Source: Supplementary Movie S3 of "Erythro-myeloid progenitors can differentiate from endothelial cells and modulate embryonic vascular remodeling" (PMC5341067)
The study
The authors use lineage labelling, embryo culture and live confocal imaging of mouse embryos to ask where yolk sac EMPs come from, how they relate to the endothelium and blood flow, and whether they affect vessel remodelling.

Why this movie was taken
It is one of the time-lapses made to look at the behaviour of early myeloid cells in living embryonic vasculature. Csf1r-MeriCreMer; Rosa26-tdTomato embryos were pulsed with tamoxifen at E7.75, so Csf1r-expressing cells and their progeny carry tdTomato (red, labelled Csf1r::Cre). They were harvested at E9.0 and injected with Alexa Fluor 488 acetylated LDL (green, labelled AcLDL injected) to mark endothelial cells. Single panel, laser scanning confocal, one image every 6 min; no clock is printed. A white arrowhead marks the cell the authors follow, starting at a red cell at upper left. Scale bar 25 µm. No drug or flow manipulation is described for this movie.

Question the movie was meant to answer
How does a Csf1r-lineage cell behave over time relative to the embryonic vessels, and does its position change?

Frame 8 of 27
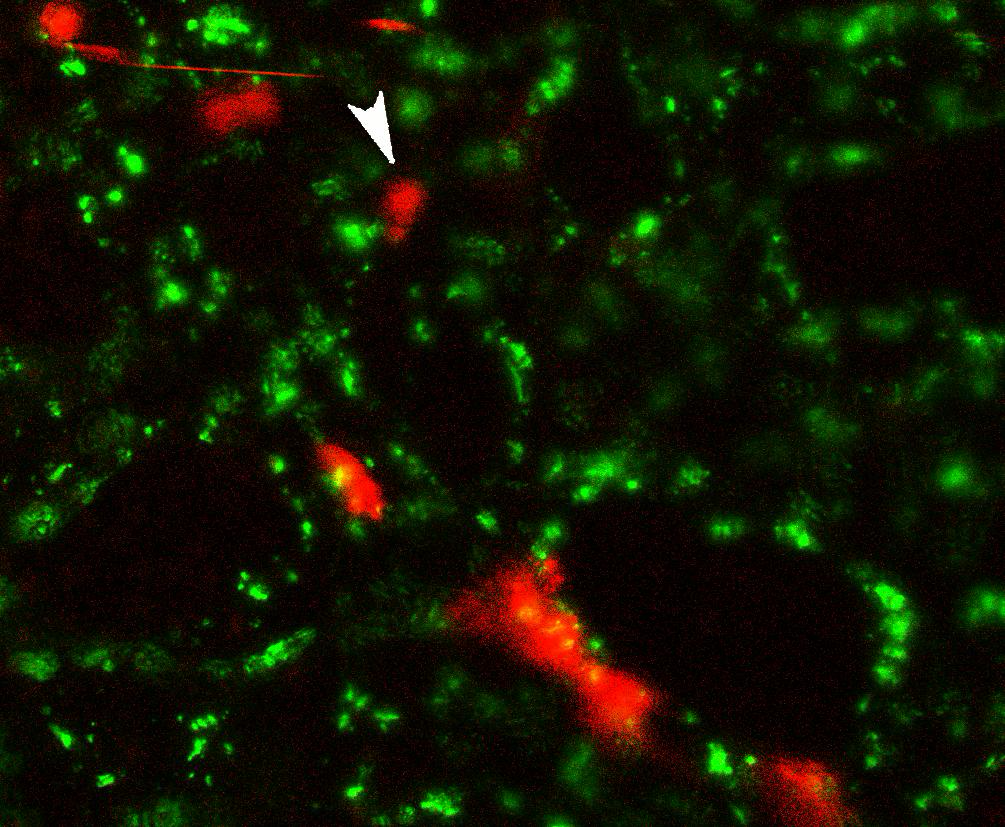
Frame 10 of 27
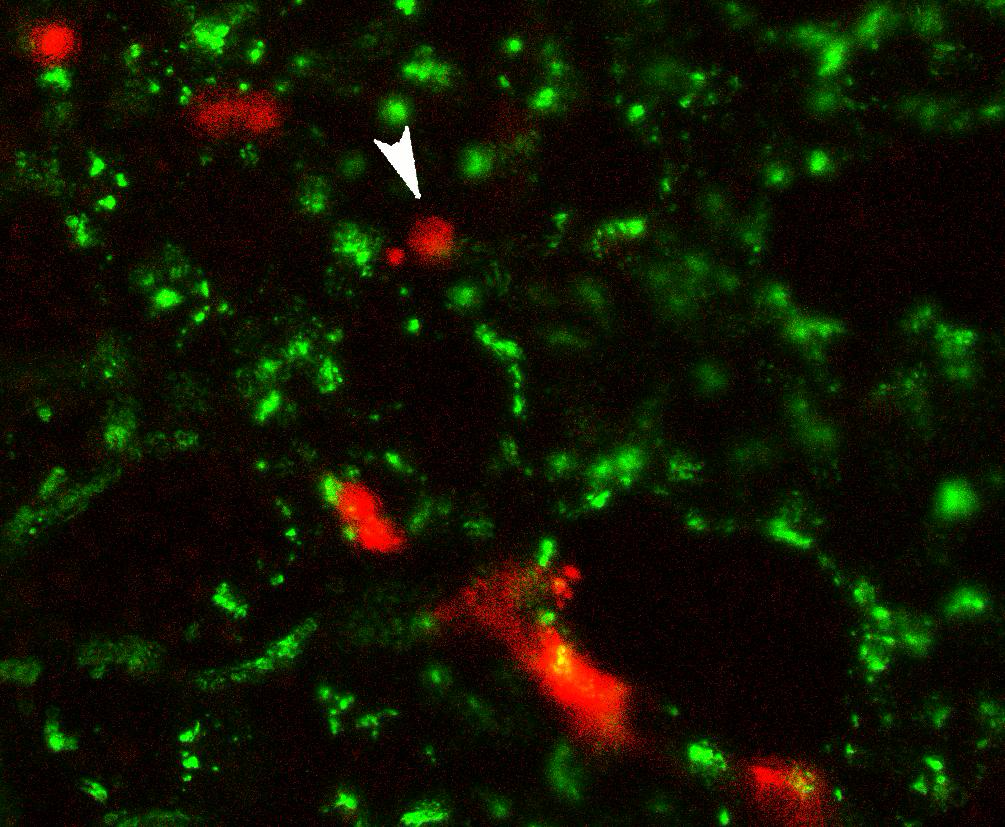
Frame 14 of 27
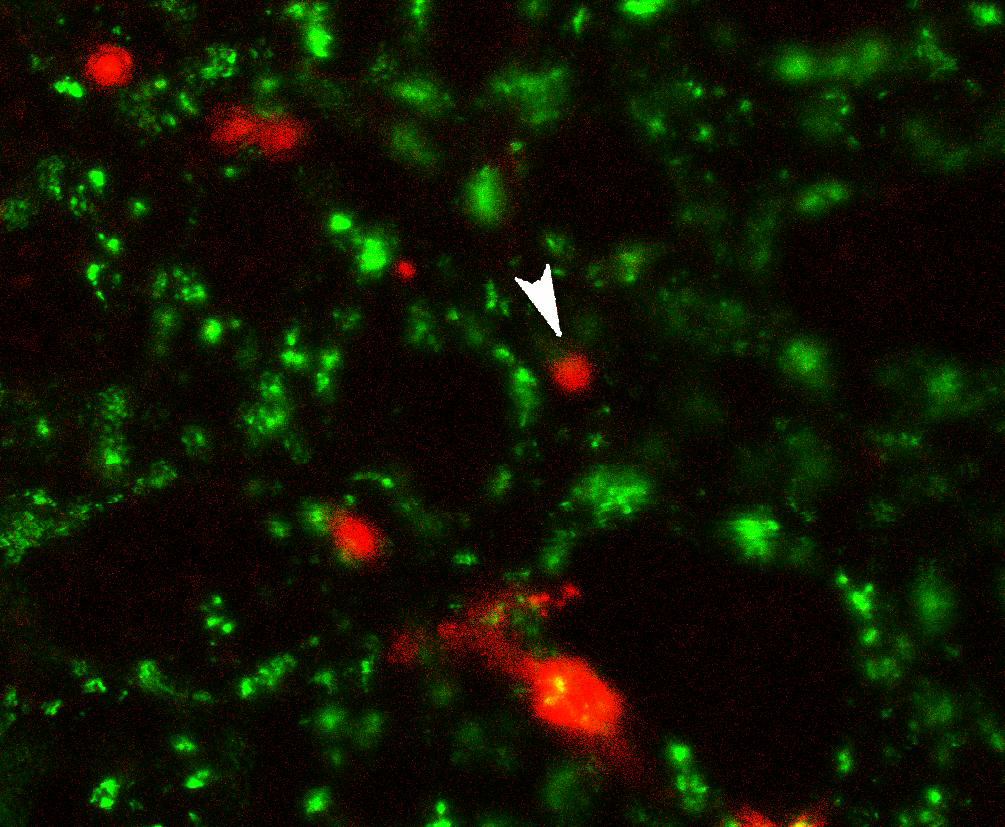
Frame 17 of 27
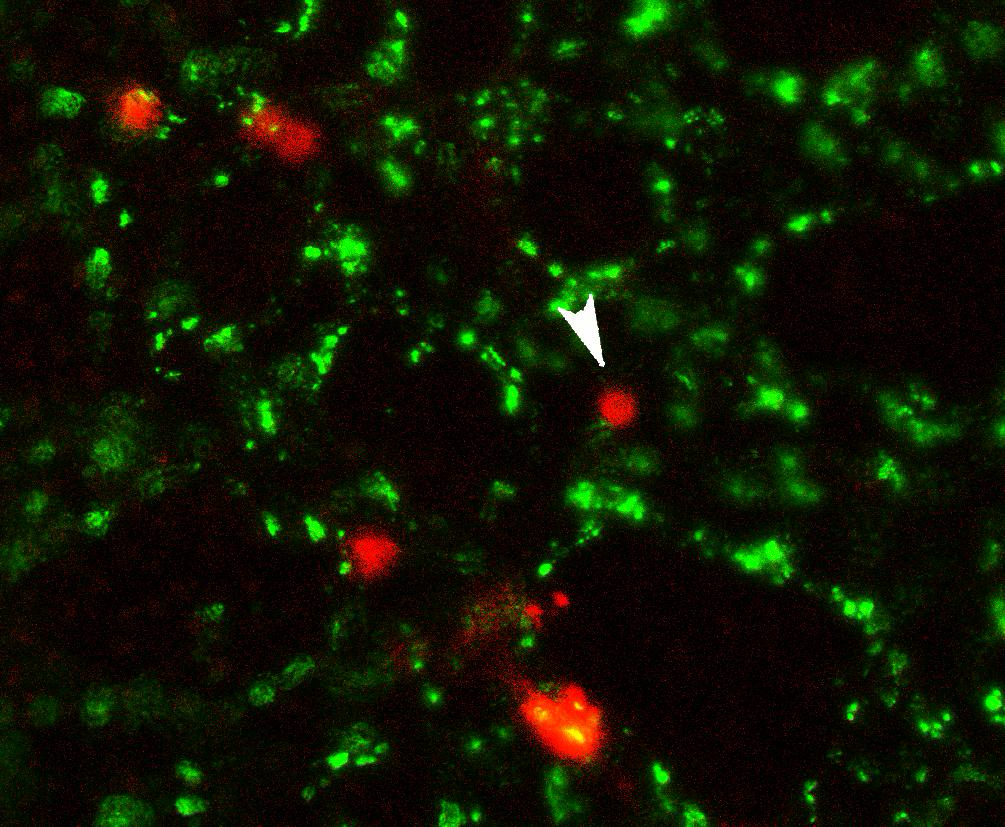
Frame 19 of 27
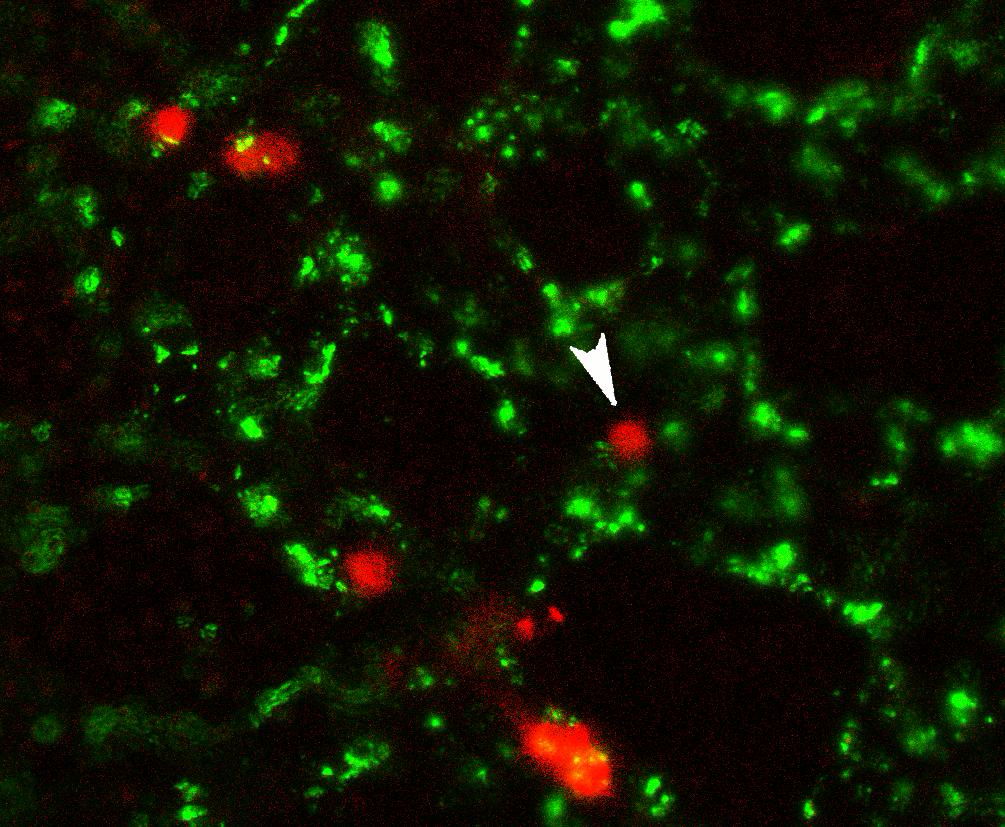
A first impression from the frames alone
The oval cell becomes two-lobed, then abruptly loses one lobe and rounds up: possible late cytokinesis or separation of a pair. Close-ups in frames 10-13 show a dumbbell-like outline with a shallow waist. By frame 14 the leading lobe is gone, and by frames 15-16 the remainder is round and almost stationary. Established knowledge: blood progenitors round up and divide quickly, and a daughter can leave. Inference: the lost lobe may be a daughter or abutting partner that detached. This would be one release event linked to division, and the remaining cell changes from mobile to anchored at the same time. Retraction or tilting out of focus could look the same, and no condensed chromatin can be seen.

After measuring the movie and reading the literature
One half of a blood-cell pair suddenly leaves
In one case, a two-lobed labelled blood progenitor, probably two touching cells, lost about one lobe's worth of signal within one 6-minute interval and left a single round cell, much like the release of one daughter cell that the authors already describe in another of their movies.

What cannot be tested comes first: there is no nuclear or membrane marker, no z-stack and no flow measurement. Whether the two lobes are two cells, whether they are sisters, and where the lost one went are inferences from one event.

A bright oval Csf1r-lineage object lies between the authors' followed cell and a large wall-lining cell. The first reader saw it become dumbbell-shaped, lose one lobe, round up and stop, and suggested late division or the parting of a pair.

The loss is real. Between frames 13 and 14 the object shortens from 103 to 67 px and its red signal falls by a third, at three thresholds; four other objects do not drop. Beforehand the halves are about equally bright; afterwards one round body of about one half's signal remains at the upper-left lobe's place. Its mean brightness is unchanged, and the vacated site reads no brighter than the field mean. The missing half does not return in 78 minutes.

Some measurements count against a clean departure. The total signal had slid by almost a fifth over frames 7-13. A second two-lobed cell lost half its signal in frames 4-6 without splitting; there both lobes stayed visible and the mean fell, as defocus predicts, unlike here. That cell had not split by frame 20, so one of two dumbbells lost a lobe, and shape alone is no proof of division.

Two parts of the description fail. Two lobes are already plain in frames 2, 3, 6 and 7, over an hour before the loss, so cytokinesis in frames 10-13 is unlikely. And the object moves relative to tissue up to frame 11, then stalls for two intervals before the loss, so stopping and splitting do not coincide.

The best account, about 75%, is that two touching cells parted and one left, probably into blood. A joined pair, or one long cell, tipping out of the single plane remains possible. A cell of matching brightness appears 67 um away in frame 15 only, and cannot be identified.

The source paper already reports this behaviour: in Movie S1 and Figure 4 one daughter of a divided cell enters circulation while the other stays, and the Discussion notes abrupt disappearance. My photometry shows the same one-unit loss there, though two identical frames blur its timing. The S3 legend does not mention the oval object. Round yolk-sac pre-macrophages are known to enter vessels and travel fast. What is left as new is one doublet that moves together and loses a member straight from contact: a modest second example of a known kind.

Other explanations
1. A single elongated cell, or a still-joined pair, tips so that one lobe leaves the focal plane (about 18%). For: remnant as wide as the old minor axis; one plane; earlier slide in signal; focus demonstrably halves the other oval's signal in frames 4-6. Against: that loss came with falling mean and both lobes still visible, whereas here the mean is unchanged and no haze is left; length stayed at 92-103 px and the halves equal up to frame 13; no return. Not excluded, because a tilt within 6 min could hide the lobe beneath its partner. 
2. One cell retracts and rounds up (under 5%). Predicts conserved signal; about a third is lost in one step. The upper oval shortens from 91 to 82 px over frames 15-19 with signal 356 to 367k, n=1. 
3. Cytokinesis during frames 10-13 (under 10%). Two lobes from frame 2, 66 min earlier, with no round mitotic stage or deepening furrow. Earlier division with lasting contact stays possible. 
4. Whole-frame focus, gain or bleaching artefact (about 2%): 4 of 4 controls do not drop. 
5. Unrelated neighbours rather than sisters: indistinguishable here. Waist alone is not proof of division: the upper oval is two-lobed too and had not split by frame 20.

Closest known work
NEAREST: PMC5341067 (source; opened): one member of a two-cell pair vanishes abruptly, partner retained. Differs: the authors called a division, and the daughters were visibly apart for about 36 frames (3.6 h) before release; here one is lost straight from contact. That is all that is left as new. 
PMC5758709 (opened, passages): yolk sac CX3CR1+ pre-macrophages enter vessels; spherical cells travel at about 210 um/s, some roll at 25 um/s, some re-adhere transiently. Same: a round myeloid progenitor can vanish into flow in far less than 6 min. Differs: no pair splitting in the passages read. 
PMC5748852 (opened, passages): mouse aorta time-lapse; 14% of cluster cells and 0.3% of budding cells divided. Differs: other site; division not tied to release in the passages read. 
PMC6172468 (not opened; abstract opening): EMP number depends on proliferation after emergence.

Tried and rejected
Whole-frame gain, focus or bleaching at frame 14: rejected, 4 of 4 controls. Threshold dependence: step holds at 45, 60 and 90. Dim out-of-focus lobe left behind: none above the field mean at the predicted site; a search around that site reached 45, and the site lies beside the remnant, so a weak trace cannot be excluded. Waist newly forming in frames 10-13: rejected. Stall coincident with loss: rejected. Tracing the lost lobe: no match in frame 14, one matching transient object in frame 15, not attributable. My first report did not mention that the upper oval halved in signal in frames 4-6; checked, it dims without splitting. Automatic tracking merged control cells with neighbours or an arrowhead (upper oval in frames 8 and 21-25, arrowhead cell at 21); those values were not used. S1 frames 78 and 79 are identical. S1 and S3 intensities are not comparable in absolute terms. Five searches gave no closer case; absence there is weak evidence.

